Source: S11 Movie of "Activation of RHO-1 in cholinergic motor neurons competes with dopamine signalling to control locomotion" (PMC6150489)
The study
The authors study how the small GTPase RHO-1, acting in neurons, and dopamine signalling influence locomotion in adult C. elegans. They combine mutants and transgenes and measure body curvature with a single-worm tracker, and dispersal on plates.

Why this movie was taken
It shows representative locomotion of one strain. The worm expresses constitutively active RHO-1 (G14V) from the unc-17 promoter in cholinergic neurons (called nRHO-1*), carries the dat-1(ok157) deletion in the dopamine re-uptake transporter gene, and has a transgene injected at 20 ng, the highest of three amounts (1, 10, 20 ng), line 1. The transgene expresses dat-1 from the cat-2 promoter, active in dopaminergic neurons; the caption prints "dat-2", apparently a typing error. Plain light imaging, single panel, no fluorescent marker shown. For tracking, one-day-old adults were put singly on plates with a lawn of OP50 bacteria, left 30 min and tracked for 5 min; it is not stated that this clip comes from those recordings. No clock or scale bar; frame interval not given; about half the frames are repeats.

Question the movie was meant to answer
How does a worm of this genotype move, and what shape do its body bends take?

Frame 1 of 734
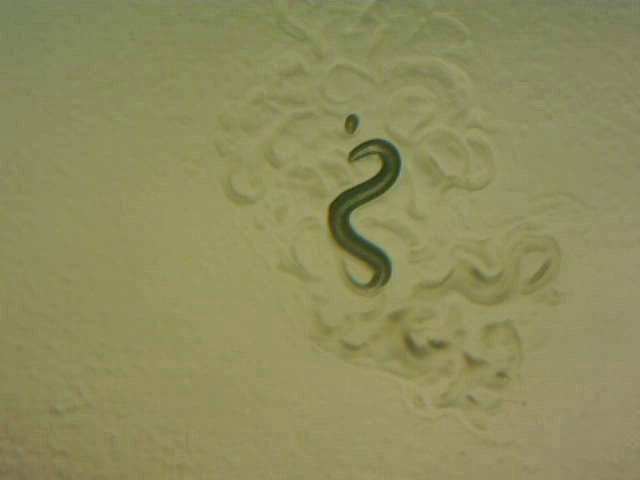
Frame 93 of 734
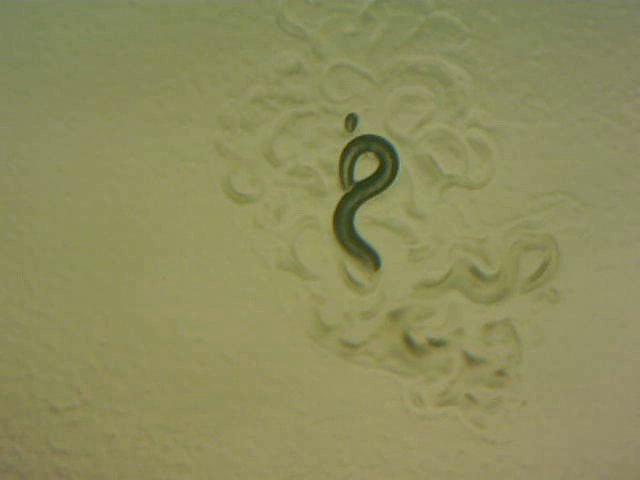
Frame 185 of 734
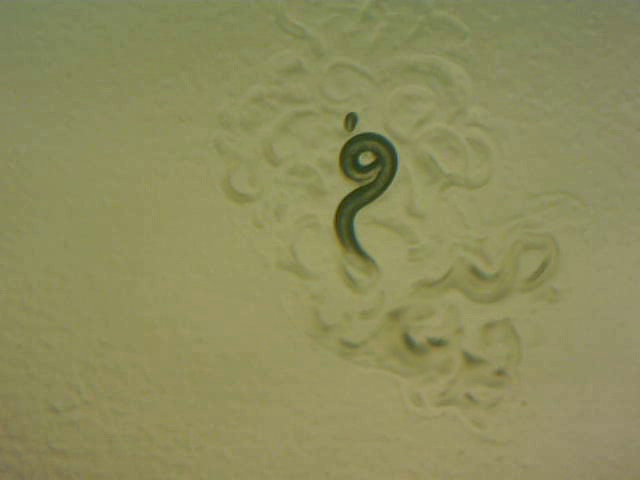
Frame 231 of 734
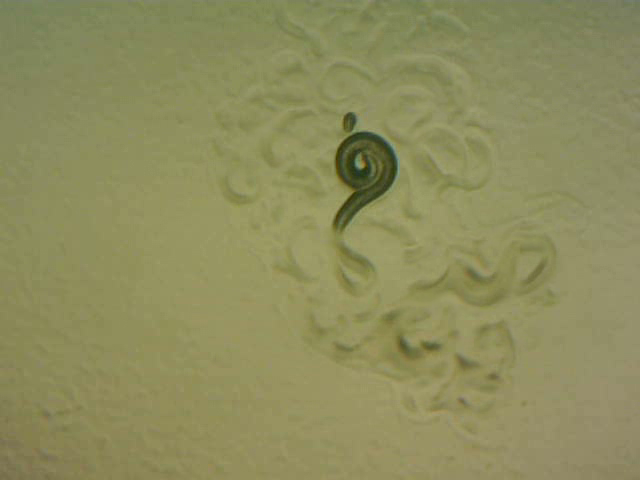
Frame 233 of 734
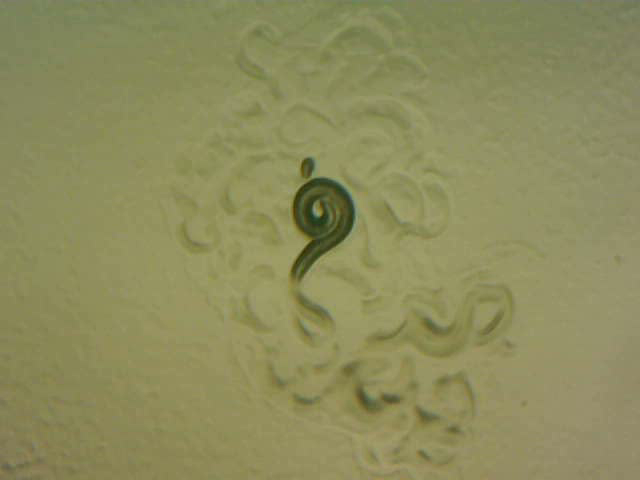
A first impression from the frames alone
Existing bends pass off the tail but no opposite bend replaces them at the head: bend initiation may fail while path-following stays intact. In frame 1 the body carries about three alternating curves. By 93 it has a loop plus one opposite curve. By 231 little of the opposite curve is left, and by 327-377 almost the whole body shares one same-side curve. The earlier opposite curves stay roughly fixed on the lawn while the body slides through them and out past the tail, so propulsion and posterior following work. What is missing is a new opposite bend behind the head. In normal crawling (established) the head side-switch seeds each new bend. I infer that active RHO-1 with dat-1 restored may impair side-switching or its hand-off to the neck more than wave propagation. The coil would then result from failed initiation rather than uniformly larger amplitude. Passive groove-following could explain part of the posterior behaviour.

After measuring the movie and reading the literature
Worm coils when its head turns back late
An overactive, "loopy" worm slides forward into a one-sided coil because its presumed head keeps bending the same way, but the head does begin the opposite bend after leaving the coil, so the switch is not absent; whether it is late, cramped or partly faulty cannot be settled from one worm.

The test that would decide this, bend starts per distance moved in many worms, on lawn and bare agar, could not be made from these clips.

A crawling worm normally starts each bend at its leading end, switches side, and lets the bends run back along the body. The first reader saw old bends leave past the tail with no opposite bend replacing them. Between frames 1 and 377 that is what this one worm does. With an egg on the lawn as a fixed mark, the rear opposite bend stays within a few pixels over frames 33-161 while the body slides through it. The front keeps one curvature sign in the reliably traced frames, and by 341-377 the worm is a single coil. A small reversal at 91-121 interrupts this; a field shift at 231-235 is harmless.

The explanation, failed initiation, is not supported when the movie is followed further. From 477 the tip passes the egg, and at 527-611 the head is curved to the opposite side. But it is pulled back at 617-629, so the bend is started and not carried through.

Across the three coiling worms I counted four forward loop episodes by eye. The presumed head later starts the opposite bend in three of four: here, the 10 ng worm (205-265) and nRHO-1* (about 641-711). It is carried through in two of four. The fourth, nRHO-1* at 131-301, ends by reversing with no counterbend seen. The last count speaks for some weakness in the switch.

Coiling occurs in two of four other movies: the parent nRHO-1*, so it does not depend on the rescue, and the 10 ng rescue. It is absent in nRHO-1*;dat-1 and wild type. In two of three coiling worms the presumed tail also loops deeply and then starts opposite bends when it leads, which a fault confined to the head does not predict. The paper reports higher mean curvature at all five body points and a 20 ng rescue equal to the parent at the hip.

My reading, about 60% likely, is bends too deep and prolonged at whichever end leads, with self-contact and grooves then holding the coil. Seen: the sequence, the fixed rear bend, the late counterbend. Inferred: head identity and backward movement. Untested: cause. A weak or delayed switch (20%) remains open.

Coiled, loopy posture is known for this strain and for activated Gq; ordinary coiled turns have been described as a body wave plus a head pulse. Only the order of events is new here.

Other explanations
1. Impaired head side-switch or hand-off to the neck, propagation intact (first reader): about 20%. For: one front sign in all traced frames; counterbend withdrawn here and absent in 1 of 4 episodes. Against: counterbends start in 3 of 4 episodes; deep loops also at the presumed tail in 2 of 3 worms. Complete failure is ruled out for this worm; delay or weakness is not.
2. Mechanical trapping alone (own flank and grooves): about 15%. For: the tip meets its flank at 37-93 and 141; the counterbend appears only outside the coil here. Against: front curvature is already about -9 at frames 7-15, before contact. No bare-agar test.
3. Ordinary omega or delta turn (PMC5030097): about 5%. For: similar kinematics. Against: coiling recurs within a clip and the worm stays put.
4. Artefact (drift, repeats, field jump): under 1%; egg reference.

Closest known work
Nearest, opened: PMC6150489 (source): same strain, loopy and coiled; no time sequence. PMC5638609 (opened by keyword): activated Gq egl-30(tg26) is "tightly coiled" and loopy; grk-2 in head cholinergic neurons restores that posture in the double; different gene, posture only. PMC5030097 (opened by keyword): coiled turns as body wave plus head-curvature pulse; no RHO-1. PMC6010301 (opened by keyword): trp-1 trp-2 loss or SMDD ablation gives one-sided circling with continued undulation, not coils. PMC3046162 (opened by keyword): adult nRHO-1(G14V) loopy movie. Abstract only: PMC4854516 (RME and head-bend amplitude), PMC4595081 (coiler tracking). Left as new: only the order of events, a coil followed by a late opposite bend, in these clips.

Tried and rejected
Skeleton through the coil: false loops around the pale gut, so only free-head frames were used. Drift rejected by the egg reference. Frame-difference test for repeats uninformative: compression noise about 1.3-1.5 throughout. Frame interval unknown, so no rates. The lowest-point track stops describing the tail after about 350. Withdrawn from my first draft: 75% for the best explanation, and the omission of the episode that ended without a counterbend.

